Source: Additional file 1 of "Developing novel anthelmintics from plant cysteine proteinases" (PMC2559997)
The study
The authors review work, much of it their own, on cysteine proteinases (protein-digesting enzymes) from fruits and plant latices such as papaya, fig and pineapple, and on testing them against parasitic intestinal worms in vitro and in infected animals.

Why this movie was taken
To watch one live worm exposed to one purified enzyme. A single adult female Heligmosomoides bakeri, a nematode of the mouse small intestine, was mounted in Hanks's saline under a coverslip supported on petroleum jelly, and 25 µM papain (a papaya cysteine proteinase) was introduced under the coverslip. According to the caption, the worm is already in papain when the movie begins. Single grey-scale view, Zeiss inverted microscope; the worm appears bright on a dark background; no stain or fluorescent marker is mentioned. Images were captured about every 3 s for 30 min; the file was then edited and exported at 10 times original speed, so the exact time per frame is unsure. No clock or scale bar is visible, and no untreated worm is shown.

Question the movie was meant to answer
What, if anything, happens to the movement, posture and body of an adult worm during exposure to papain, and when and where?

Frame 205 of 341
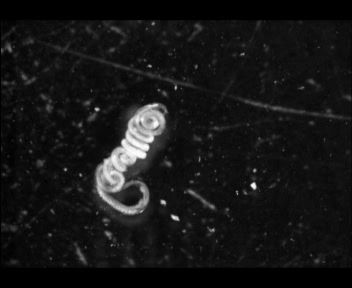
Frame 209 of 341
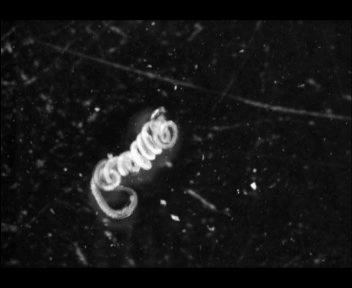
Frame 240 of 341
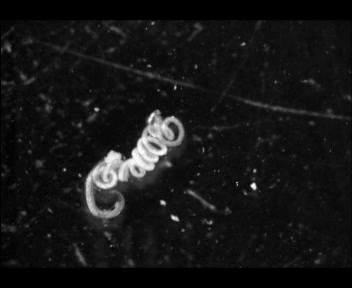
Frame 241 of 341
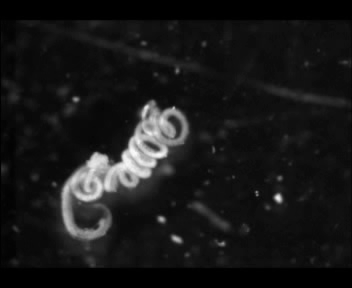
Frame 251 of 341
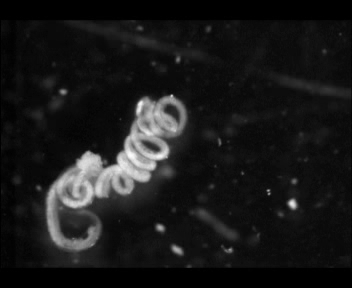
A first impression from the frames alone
The distant helix unwinds while the hernia grows, suggesting that the resting coil may depend on internal pressure. Seen: the end spiral changes from a compact multi-turn face to a wide, open loop, and neighbouring turns separate, during and just after growth of the mass. The helix has no visible breach itself. Established: intact dead worms of this species are reported to stay tightly coiled, so loss of muscle activity alone should not open it. Inference: one local leak could slacken the whole tube, and the natural coil may need a pressurised wall as well as a curved one. Papain softening of the wall, residual stretching or flow could also open the coil, especially as loosening continues slowly after the mass stops enlarging.

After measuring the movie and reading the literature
End loop opens during rupture, then closes again
In one worm rupturing in papain, the far end of its coil opened while the leak grew and later looked wound up again, so this movie does not show that the coil depends on internal pressure, although it cannot rule that out.

The first reader saw the far end of a worm's helix open while viscera came out of a lesion lower down, and proposed that the leak slackened the whole body, so the natural coil may need internal pressure. That cause cannot be tested here: there is one worm, one rupture, no puncture without enzyme, no untreated worm and no pressure measurement.

The opening is real. From frame 206 the compact end spiral becomes a tilted loop and its lumen grows from 25 to 110 px2 by frame 240 at fixed magnification, while body width stays near 5 px. All 13 sampled images from 209 to 239 show the opening; none of the 29 sampled between frames 131 and 206 does. The lesion is a nub by about 186, protrudes at 206 and swells to about 234. The two overlap.

Several results favour slackening, and I report them first. Small gaps also grow in the middle of the helix and close to the leak (5 to 18 and 16 to 51 px2), the thresholded helix lengthens and widens, the growth is smooth, and one turn stays open to the end. On rechecking I withdrew a statement that these turns stay tight.

Others point away. The opening starts in two whole-body lurches, one image interval each, in which the protrusion also appears, so cause and effect cannot be ordered. Middle-turn spacing changes little (8.5 to 9.1 px on one flank, 7.9 to 7.0 on the other). The end loop's outer extent rises only from 27.9 to 29.2 px, so tilt contributes. Before any leak, 11 of 40 images were already as open as just after it, though only 2 reach the later maximum. Finally, the end lumen, corrected for zoom, falls from 97-98 px2 at 266-270 to 7-20 by 301-341, and a compact spiral is seen again with the leak still open. That may be re-winding or a changed viewing angle.

My reading, inferred, is a posture change at the free end of a shifting, perhaps still contracting worm (about 50%). General pressure loss is about 20%, passive push 18%, papain softening 12%.

The source paper describes coil, lesion and rupture, and blames pressure for the bursting, not for the coil; its Figures 1-4 show no posture. The nearest paper opened finds dead, unpunctured H. bakeri always tightly coiled. What is left is one worm's transient opening, an ordinary event without controls.

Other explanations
1) Pressure loss slackens the coil (first reader), about 0.2, raised after a check. For: overlap in time; gaps grow along the helix, largest at the free end, as slackening of an end-free coil might; the paper ascribes bursting to high internal pressure. Against: end appears to close again with the leak open; little change in middle spacing; no measurable narrowing of the limb, near pixel limits. Dead but unpunctured worms are tightly coiled, which does not test it.
2) Passive push by rotation, expelled contents, flow or contact, about 0.18. For: helix angle 69->56 degrees over 185-205, before the free protrusion, then 43 by 209. Against: debris in the field stays put, so no strong bulk current.
3) Papain softening of wall or muscle, about 0.12. For: cuticle damage documented with papaya latex and ficin; the next turn stays open. Against: end later closes.
4) Edit or display artefact, below 0.05: field is fixed in 107-240; zoom and pan come at 240/241, 250/251, 253-256. They limit comparison of earlier and later areas.

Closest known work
PMC11461085 (opened by keyword), nearest: H. bakeri killed by cold, heat or a chemical are all tightly coiled; authors infer muscles helical at rest. Same species and posture question; differs in that worms were not punctured or enzyme-treated. Left as new here: one ruptured worm's end coil opening, then looking closed again.
PMC2559997 (source, opened): coil, lesion and pressure-driven rupture; not this posture change.
PMC8180098 (opened by keyword): same enzyme family and species, rupture by internal pressure; no coil result in passages found.
PMC10978802 (opened by keyword): C. elegans stiffness and pressure; cites Park et al. 2007 that puncture has a modest effect. Stiffness in another worm, not coil shape.

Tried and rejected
Claim dropped on rechecking: that turns between leak and end stay tight; a check finds small gaps growing there. Spacing values corrected from a check (8.5->9.1 px, right flank). A fixed hernia box also holds coil and fell as the worm rotated; outlines viewed instead. Whole-worm hole counts sometimes include the posterior arch (520-542 at 197-203), so upper holes only were used. PCA helix length includes end turns, reported but not used alone. The frame-301 lumen minimum depends on threshold; the overall decline does not. First loading script failed.

